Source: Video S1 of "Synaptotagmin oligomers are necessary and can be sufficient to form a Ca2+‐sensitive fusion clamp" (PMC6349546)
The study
The authors use a cell-free system of purified proteins and artificial membranes to test how the calcium sensor Synaptotagmin1 (Syt1) and its oligomers affect SNARE-driven vesicle docking and fusion. Small lipid vesicles stand in for synaptic vesicles; a lipid bilayer suspended over 5 µm holes in a silicon chip, carrying preformed t-SNAREs (Syntaxin1/SNAP25), stands in for the plasma membrane.

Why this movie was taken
It shows the condition without Syt1. The vesicles carry only the v-SNARE VAMP2 (about 12 outward-facing copies each). No calcium is added in this phase. Vesicles are added from above and imaged from below by confocal microscopy at 37 °C. Red is ATTO647N-PE, a fluorescent lipid in the vesicle membrane; the bilayer itself is not labelled in this colour. A vesicle attached to the bilayer appears as a discrete spot. Single panel, 17 frames, about 0.15 s apart; the printed clock runs from 0.00 to 2.40 s. No scale bar is given.

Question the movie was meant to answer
How do the position and fluorescence of a vesicle carrying only VAMP2 behave over time at the bilayer?

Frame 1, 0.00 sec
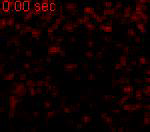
VAMP2 on each small vesicle is poised to pair with Syntaxin1/SNAP25 in the suspended bilayer, the same partnership that joins a synaptic vesicle to the presynaptic membrane. In this pairing, the SNAREs zipper from their membrane-distal N-termini toward the membranes. Partial assembly can hold a vesicle docked, and complete assembly can drive fusion. At the synapse, Syt1 binds acidic lipids and t-SNAREs, and its oligomers are proposed to restrain zippering until calcium arrives. Here Syt1 is absent, so about 12 VAMP2 copies must capture the vesicle alone, with nothing to clamp it.

ATTO647N-PE reports the fate of the vesicle membrane. A docked but mobile vesicle should wander as a compact spot, because its t-SNARE partners can diffuse in the fluid bilayer; an immobilised one should stay put. Fusion should let the labelled lipid spread into the unlabelled bilayer, so the spot would flare or spread and then vanish.

At the start, no vesicle is convincingly docked. The signal consists of weak, scattered patches of similar strength with no dominant spot. They are about half as strong over a wide central area, which is probably the free-standing membrane over its hole, with stray signal from the surrounding chip. Some patches may be free vesicles passing through the focal plane, but at this signal level they cannot be separated from detector noise, and one frame cannot distinguish brief contact from attachment.

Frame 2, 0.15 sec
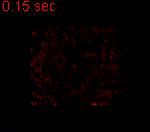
No VAMP2 vesicle has yet been held at the bilayer: none of the patches from the first frame persists as a compact spot. A SNARE-docked vesicle should remain in the focal plane even while sliding with its t-SNARE partners. A free vesicle of typical synaptic size, by contrast, would diffuse a micrometre or more in 0.15 s and could leave focus between frames.

The apparent loss of signal at the edges is not biological. This image seems to be drawn at little more than half size inside an empty border, because its patches are finer and about twice as densely packed as before. It therefore says nothing about fusion, about free vesicles leaving, or about lipid in the bilayer, and positions in it cannot be compared directly with those in the first image. A docked vesicle should still show in it as a small, very bright spot, so its absence is informative: the t-SNAREs in the bilayer still have no partner vesicle in view.

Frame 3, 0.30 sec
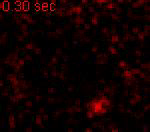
A vesicle carrying only VAMP2 has probably reached the suspended bilayer: ATTO647N-PE now forms one concentrated spot, more than twice as strong as any patch around it. It lies inside the dimmer central area that probably marks the free-standing membrane, about three-quarters of the way from its centre to its rim. VAMP2 could capture it by starting to zipper with a nearby Syntaxin1/SNAP25 complex, with no Syt1 needed for first contact. One frame cannot show that SNAREs have paired, however, and a vesicle passing through focus could look the same.

The spot has a bright core with a weaker, uneven extension to one side. A vesicle moving while the confocal beam scans it could be drawn this way, though noise could also distort it. The retained core gives no sign that labelled lipid has spread out by fusion.

The vesicle must have arrived within the last 0.15 s, since no comparable spot was present before. The image is also back at full size, so the weak signal around the vesicle is the same background as in the first image, not many vesicles arriving together.

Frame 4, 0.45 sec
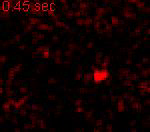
The VAMP2 vesicle is probably now held at the bilayer and sliding along it. The spot at 0.30 s is gone, and one compact ATTO647N-PE spot lies between two and three spot-widths away, toward the middle of the free-standing membrane. If the dim central area is the 5 µm hole, this step is about 1.5 µm. If this is the same vesicle, staying in focus through such a step favours membrane attachment, since a free vesicle would more often have drifted out of the focal plane. A second vesicle arriving as the first left remains possible.

A vesicle held by one or a few VAMP2-t-SNARE pairs could move this way, because the t-SNARE anchors float in fluid lipid and the whole assembly drifts with them. In another pore-spanning bilayer, syntaxin alone diffuses at about 2.3 µm² per second (PMC8071798), so a step this long would suit few SNARE links. Nothing here pins the vesicle, consistent with the absence of Syt1.

The spot is also brighter and tighter, so the labelled lipid remains in the vesicle, with no outward spread to suggest fusion. The gain probably means the vesicle settled closer to focus or moved less during the scan.

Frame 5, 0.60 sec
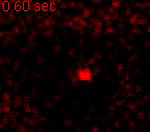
The VAMP2 vesicle is still held at the bilayer and still sliding along it. Its compact ATTO647N-PE spot has shifted by between one and two spot-widths, further toward the middle of the membrane, leaving nothing at its former site. This third consecutive in-focus appearance strengthens the case for one attached vesicle over separate passing ones. If the dim central area is the 5 µm hole, the step is about 0.8 µm, still shorter than the roughly 2 to 3 µm expected of a free vesicle of synaptic size at 37 °C. That fits drag from t-SNARE anchors moving through viscous lipid. Two steps in a similar direction are too few to suggest anything beyond a random walk.

The core remains about as bright, with no surrounding halo, so the vesicle has kept its labelled lipid, although the core is at the display limit and small losses could be hidden. Even without Syt1 as a clamp, fusion has not followed capture at once. Probably its SNAREs are only partly zippered, or too few have yet assembled to merge the membranes.

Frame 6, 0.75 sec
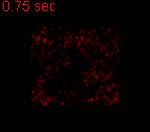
The VAMP2 vesicle has probably fused with the bilayer within this 0.15 s interval, as its compact ATTO647N-PE spot is abruptly gone. Full zippering of its VAMP2 with Syntaxin1/SNAP25 would merge the membranes and release the labelled lipid. At typical lipid diffusion rates of a few µm² per second, that lipid would spread over a micrometre or more before the next image, so the outward flare could be missed entirely.

This image is again drawn at little more than half size inside an empty border, as at 0.15 s, so its dark edges are not a dimming of the bilayer and its patches cannot be matched to the last docking site. Even shrunk, the vesicle should still have been by far the brightest spot, and no spot like it is present anywhere, so the loss is real.

Detachment would also remove the spot. In a similar pore-spanning assay, however, docked vesicles whose signal dropped to baseline in one step proved to have fused quickly, and detachment was extremely rare (PMC8071798). Capture lasted roughly 0.3–0.6 s without Syt1 or added calcium. In the same kind of assay with about 13 VAMP2 copies, about one-fifth of unclamped vesicles had fused by 0.59 s and about half by 1 s (PMC7220375), so this vesicle was rather early but not unusual.

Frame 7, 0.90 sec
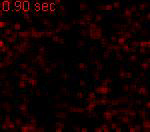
The VAMP2 vesicle has not returned as a docked particle, which keeps fusion the likeliest outcome. The image is back at full size, with patchy signal across the field and the dim central membrane area still visible, yet no spot stands out as the vesicle did. One somewhat stronger, uneven patch lies over the membrane about two spot-widths from the last docking site. It carries only about a quarter of the vesicle's signal and is matched by patches elsewhere, so it is not convincingly a vesicle or its lipid.

If the SNAREs zippered fully, the vesicle's ATTO647N-PE has joined the fluid bilayer. A vesicle about 50 nm across carries roughly 0.01 µm² of membrane, against about 20 µm² over a 5 µm hole, so its label would be diluted too far to see. The patches are therefore background rather than spreading lipid.

A vesicle that let go and drifted out of focus would also leave nothing here, so this movie supports the loss better than its cause.

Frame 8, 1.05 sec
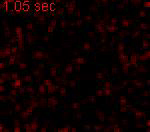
The bilayer still holds no visible docked vesicle. The VAMP2 vesicle has now been missing for three consecutive images, and no other has taken its place. The weak ATTO647N-PE patches have rearranged across the whole field, and the stronger patch seen near the last docking site at 0.90 s has not persisted as a compact spot. That supports reading these patches as background, since a vesicle held by SNAREs should recur as one spot close to its previous position.

The lasting absence makes a brief excursion out of focus less likely. Photobleaching is also a poor explanation: a vesicle carrying many labelled lipids should dim over several images, whereas this one stayed bright until it vanished within one interval. Fusion, with its lipid diluted into the bilayer, therefore remains the likeliest outcome, but detachment is still not excluded.

Unpaired t-SNAREs probably remain in the bilayer, so the lack of a new capture over 0.3 s may simply mean that few vesicles reach this area.

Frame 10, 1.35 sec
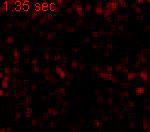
The bilayer still shows no convincing docked vesicle. The VAMP2 vesicle has now been missing for five consecutive images, about 0.6 s, longer than it was visibly held. A vesicle that had merely let go might have been recaptured quickly by nearby t-SNAREs, so its failure to return leans slightly further toward fusion. The support is weak, because a free vesicle of typical synaptic size could diffuse several micrometres away in that time.

The scattered signal keeps rearranging, and at 1.35 s a few patches are stronger, including a compact one well away from the last docking site. It was not there at 1.20 s, hardly exceeds other patches in the same image, and lies well outside the dim central area that probably marks the free-standing membrane. A vesicle fusing into the suspended bilayer would not be sought there, so this patch is best read as background. For now, the system looks unchanged: if fusion occurred, the vesicle's ATTO647N-PE is too dilute in the bilayer to distinguish from background.

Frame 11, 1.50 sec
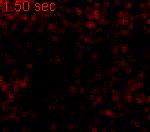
No new VAMP2 vesicle has been captured. The compact ATTO647N-PE patch at 1.35 s does not recur as one bright spot, and the patches now present within a vesicle-sized step of it are no stronger than several others across the field. Together with its place outside the probable free-standing membrane, this makes it background rather than a vesicle touching t-SNAREs. Its loss should not be counted as another fusion, because it was never seen held.

The first vesicle is still missing after six images. If it fused, its VAMP2 probably now sits with Syntaxin1/SNAP25 as fully zippered complexes lying in the bilayer itself. With no disassembly machinery such as NSF mentioned in this purified system, those t-SNAREs would stay occupied, but a dozen VAMP2 copies could use up only a few, so scarce arrivals remain the simpler reason for the quiet.

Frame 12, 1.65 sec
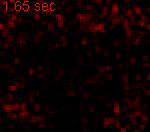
The bilayer still holds no convincing docked vesicle, and the first VAMP2 vesicle has now been missing for seven consecutive images, about 1 s. A few ATTO647N-PE patches near the edges of the field are stronger than at 1.50 s, but they carry only about a third of the vesicle's signal. The brightest is broad and smeared and lies outside the dim central area, so it is not evidence of a second capture.

The flicker is again weakest through the middle of the field, at about a third of its level outside, as in the first image before any capture. Taken over the images so far, this dim area is roughly circular and keeps its place, and the vesicle stayed inside it throughout its visible life. It is therefore probably the free-standing membrane over its hole, with stray signal from the chip around it. Because it predates the vesicle, it cannot be an effect of fusion. The dark membrane shows no detectable label left behind, which fits dilution after fusion or departure equally well.

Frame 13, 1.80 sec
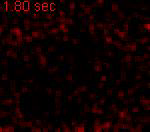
The bilayer has still captured no second VAMP2 vesicle. The strongest ATTO647N-PE patch at 1.65 s does not recur nearby as one compact spot, and the patches now present are similar in strength and newly arranged. A SNARE-held vesicle should have stayed in focus and moved only a short step, as the first one did, so these patches are best read as background.

The first vesicle has now been missing for eight images, a little over 1 s. This adds little to the choice between fusion and detachment, because lipid diluted into the bilayer and a vesicle lost to solution would both leave nothing to see by now.

The membrane area still stands out as the dim centre of the field, at less than half the level around it. Individual weak patches flicker within it from image to image, but the area itself stays in place, as a fixed hole in the chip should.

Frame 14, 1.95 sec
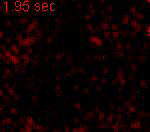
The bilayer still shows no second captured VAMP2 vesicle, and the first has now been missing for nine images, about 1.2 s. The ATTO647N-PE patches have rearranged again. Several now cluster toward one side of the field, which could be mistaken for lipid spreading from a fusion. This cluster, however, is centred outside the dim area that probably marks the free-standing membrane, and no bright docked spot preceded it. Lipid released into a fluid bilayer should also thin out smoothly, whereas this is a set of separate, uneven patches. It is therefore background.

One short, elongated patch apart from the cluster, close to the probable rim of the hole, is somewhat stronger, with no clear counterpart there at 1.80 s. A vesicle arriving and moving during the scan could look like this, as the first did at 0.30 s, but this patch carries only about a third of that signal and patches of similar strength lie elsewhere. SNARE-mediated capture would need it to recur nearby as one compact spot.

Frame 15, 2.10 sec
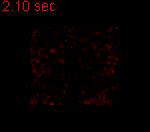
The bilayer still shows no second captured VAMP2 vesicle, and the elongated ATTO647N-PE patch at 1.95 s, the latest candidate for an arrival, does not recur as a compact spot. SNARE pairing should have held a real arrival in focus within a short step, so that patch was probably background or a touch too brief to dock.

This image is again drawn at little more than half size inside an empty border, as at 0.15 and 0.75 s, so its dark edges say nothing about the bilayer, and its patches cannot be matched by position to those before. The same reduced image has now appeared before any capture, just after the vesicle's loss and in this quiet period, so it is unrelated to docking or fusion. A vesicle as bright as the first would still show in it as a small intense spot, and none is present.

The first vesicle's absence, now ten images, still does not separate fusion from detachment.

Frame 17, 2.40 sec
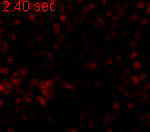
The bilayer shows no confirmed second capture by the end of the movie, and the first VAMP2 vesicle has been missing for twelve images, about 1.8 s since it was last seen. At 2.40 s the strongest ATTO647N-PE signal is a broad, uneven patch over the probable membrane but well away from the last docking site, with no matching spot at 2.25 s. A vesicle arriving and moving during the scan could contribute, but the patch carries only about a third of the docked vesicle's signal, is less compact and has no later image to test it. Without a docked spot beforehand, it is not evidence of lipid spreading from fusion either.

Overall, the vesicle was visible for three images, slid along the bilayer without dimming, then vanished within one interval. That sequence fits mobile SNARE docking followed by spontaneous fusion, as expected without Syt1 to restrain zippering, and the authors' own caption names this vesicle's behaviour as fusion. In a related assay, VAMP2-only vesicles were likewise mobile and most fused about 1 s after docking (PMC7220375). No lipid spread was resolved here, so this movie alone cannot exclude detachment, and one vesicle cannot show what Syt1 changes.

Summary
VAMP2 on a vesicle pairs with Syntaxin1/SNAP25 in the bilayer. Partial zippering can dock the vesicle, and full zippering can fuse it. Without Syt1, nothing here should clamp that progression. The background is persistently weaker over a fixed, roughly circular central area, probably the free-standing membrane over its 5 µm hole. No vesicle was convincingly docked at 0.00–0.15 s. At 0.30 s one concentrated ATTO647N-PE spot appeared inside this area, probably a vesicle reaching the bilayer. At 0.45 s it lay about 1.5 µm away and at 0.60 s about 0.8 µm further, taking the central area as 5 µm across, still compact and bright. Remaining in focus through these steps suggests a vesicle held by SNAREs whose t-SNARE anchors drift in fluid lipid. By 0.75 s the spot was gone, and it never returned. Spontaneous fusion, with labelled lipid diluted into the bilayer, is the likeliest explanation. From 0.75 to 2.40 s weak patches rearranged without any persisting as a spot or exceeding about a third of the vesicle's signal, so no second capture was confirmed. The images at 0.15, 0.75 and 2.10 s are drawn at little more than half size inside an empty border; their dark edges are not a change in the bilayer, though a vesicle as bright as the first would still have shown.

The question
The movie answers most of this. For position, the VAMP2-only vesicle is mobile, shifting between 0.30, 0.45 and 0.60 s rather than staying fixed, assuming these frames show one vesicle. For fluorescence, the spot brightens after 0.30 s, stays strong at 0.60 s and is lost by 0.75 s, with no return through 2.40 s. Its core is at the display limit, so small lipid losses could be hidden. The abrupt loss fits fusion without added calcium, and the authors' caption calls it fusion. No frame resolves lipid spreading, so detachment is not excluded by this movie, but one-step loss in a similar pore-spanning assay was found to be rapid fusion, with detachment extremely rare (PMC8071798). One vesicle cannot show what Syt1 changes; in the companion movie with wild-type Syt1, a vesicle instead stays in one place for minutes.

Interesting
First, the vesicle was held for roughly 0.3–0.6 s before it vanished. In related work at about 13 VAMP2 copies, 79% of unclamped vesicles survived at 0.59 s and 47% at about 1 s, against more than 95% with Syt1 even at 2 s (PMC7220375), so this one was rather early. The delay could be the time needed to recruit and zipper enough SNAREs. Confidence is moderate for fusion, low for the cause of the delay. Measure delays at millisecond resolution while varying VAMP2 copy number, and add a content dye to separate fusion from detachment.

Second, its displacement fell by about half between the two steps. More SNARE pairs engaging could increase drag before fusion, but two steps of a random walk could differ this much by chance. Elsewhere, mobile docked vesicles diffused about five times more slowly than syntaxin alone (PMC8071798), so drag from membrane contact and multiple SNAREs is plausible. Confidence is very low. Track many vesicles and compare mobility with t-SNARE density, using soluble VAMP2 to block pairing.

Third, no confirmed vesicle replaced the first for about 1.6 s. Scarce arrivals are the simplest cause; limited free t-SNAREs would be another. Confidence is low. Vary vesicle and t-SNARE concentrations separately and measure capture rates.

